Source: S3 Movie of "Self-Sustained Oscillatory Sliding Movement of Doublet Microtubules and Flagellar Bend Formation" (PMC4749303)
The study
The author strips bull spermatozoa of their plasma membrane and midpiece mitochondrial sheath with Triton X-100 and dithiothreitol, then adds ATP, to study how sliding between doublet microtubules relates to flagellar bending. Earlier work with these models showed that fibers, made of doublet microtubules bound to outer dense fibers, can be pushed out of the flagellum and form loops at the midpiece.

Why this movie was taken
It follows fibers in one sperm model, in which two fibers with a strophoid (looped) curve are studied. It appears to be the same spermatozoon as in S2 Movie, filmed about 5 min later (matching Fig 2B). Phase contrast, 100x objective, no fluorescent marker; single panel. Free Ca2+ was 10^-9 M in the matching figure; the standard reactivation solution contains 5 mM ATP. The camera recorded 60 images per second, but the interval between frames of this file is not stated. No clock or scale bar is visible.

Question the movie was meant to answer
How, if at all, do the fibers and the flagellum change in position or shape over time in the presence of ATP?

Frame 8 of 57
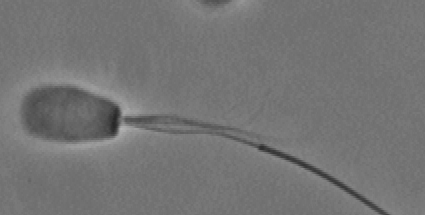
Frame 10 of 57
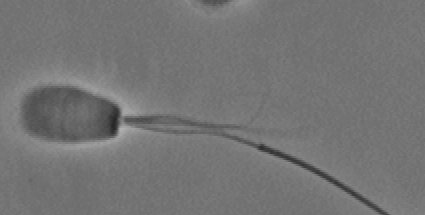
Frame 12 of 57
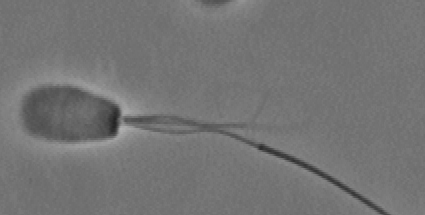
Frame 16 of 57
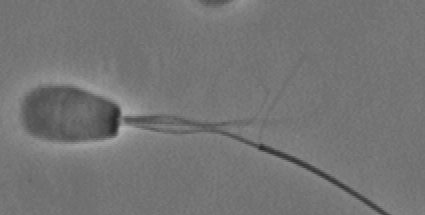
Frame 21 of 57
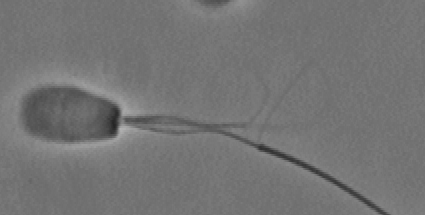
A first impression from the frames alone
Escaped fibers come back: extension beside the flagellum is reversible without visible loss of fiber. Seen: the fiber peels off, forms a loop about one head length high, then folds back along the shaft (frames 35-36), and both loops end low. Established knowledge: each dynein row pushes its neighbor in one direction, so classic sliding disintegration mainly extrudes doublets and does not reverse. Inference: retreat needs either a second set of dyneins taking over, as in the reciprocal switching of a normal beat, or stored elastic energy in outer dense fibers, annulus and neck. Reversal in fibers physically separated from most of the axoneme would imply that switching does not need the intact cylinder. No ATP-free control is shown.

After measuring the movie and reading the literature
Pushed-out sperm tail fibers slide back in
In stripped bull sperm given ATP, some fibers pushed out of the tail as loops later return, which is the main result the source paper already reports; what pulls them back is untested.

What cannot be settled comes first. No movie or text tests the return stroke by removing ATP or inhibiting dynein, and no 3D length exists. Return is seen; its cause is inferred.

Stripped bull sperm given ATP push bundles of doublet microtubules and outer dense fibers out of the tail as loops. The first reader saw the loops come back and asked whether dynein switching works outside an intact axoneme.

In this movie the return is real but only half as clear as claimed. The head is steady within 0.1 px. The upper midpiece strand lifts off at frames 6-7 and rejoins at 35-36. Of two loops, one shortens measurably: the left falls from 147 to 101 px of contour, unevenly, with its stem fixed. The right loop is untraceable at frames 7-13, measures 217-233 px until frame 42, then blurs at nearly full size. Its withdrawal cannot be told from a swing out of focus, and "no visible loss of fiber" cannot be tested.

All four other movies show outward movement and return, though S2 is this same cell, S4's return is incomplete, and only S1's contour was measured. There one loop grows from 69 to 101 px, then shrinks to 59 px, flush with the shaft. So shortening is measured in two of three loops tried.

Is the return active? In S1 the height rises and falls at similar rates, and a line fits better than decay to rest for height and contour. Against this, contour withdrawal slows from 0.98 to 0.61 px/frame, as recoil would. I put active sliding as main drive at about 65% and recoil at about 30%.

The source paper reports the finding as its central result: fibers "spontaneously retracted", usually for more than 100 cycles, without bending, in less than 10% of models. Fig 2B matches this movie. Figs 1, 3, 4, 5 and 8 plot reversals, and Fig 6 offers opposing dynein rows. Elastase-treated fibers are said not to retract. The bull loops stay joined to a linked axoneme at their ends, so switching without the intact cylinder is not shown here.

The nearest other paper opened, PMC9232216, shows oscillation by opposed dyneins in a reconstituted pair and cites cycling doublets in frayed axonemes. Nothing in the observation is new; only the drive of the return stroke stays open.

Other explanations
1. Tilt or rotation only (the reader's refuting condition, constant 3D contour). Test needed: 3D length; cannot be run. FOR: S3 right loop goes untraceable at 7-13 and after 42 at nearly full size (1 of 3 loops tried). AGAINST: S1 loop shortens 101 to 59 px and ends flush with the shaft; S3 left loop 147 to 101 px with a fixed stem, though tilt could add to that. Sole cause overall: about 5%; main reason the S3 right loop vanishes: about 60%.
2. Elastic recoil as main drive of the return. Test needed: ATP removal or inhibitor at full extension; not in the text or figures. FOR: S1 contour withdrawal decelerates; fibers are stiff; elastase, which cuts links, abolishes retraction in the text. AGAINST: single-exponential decay fits worse than a line; alternation of strands. About 30%.
3. Flow or Brownian swing: head steady within 0.1 px, repeated cycles. Under 3%.
4. Editing or playback artefact: no repeated frames, one brief event at 25-27. Under 2%.

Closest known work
PMC4749303 (opened, full): the same result, the same cell and movie, the same conclusion that bending is not needed. Nothing in the observation is left as new.
PMC9232216 (opened, passages): two opposed dynein groups between linked microtubules oscillate and bend; same principle, but reconstituted. It describes cyclic association, buckling and dissociation of doublet pairs in frayed Chlamydomonas axonemes (Aoyama and Kamiya 2005; Brokaw 2009, neither opened): cycling outside an intact cylinder is older, but there by separation, not withdrawal.
PMC10310797 (opened, passages): oscillatory dynein forces in sea urchin axonemes, doublet bundles and single doublets; forces, not fiber withdrawal.
PMC6249098 (search result only): dynein switching in cilia.

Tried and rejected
Following the S3 right loop after frame 42: too defocused; its trace at 46-47 (30.8 px) is a stub and was dropped. S1 automatic traces failed at 8 of 93 frames (33, 35, 37-42), near the peak, and were dropped, so the S1 maximum of 101 px is from frame 36. Exponential plus offset for S1 height collapsed to a line. An earlier comparison on few contour points hardly discriminated (1.37 and 1.51 px); it was redone on 43 frames. S3 traces use hand-placed waypoints on two-frame averages. Automatic S4 minima missed the upper strand at frames 36-64, so its peak is read from the kymograph. Eight searches found no closer open paper.

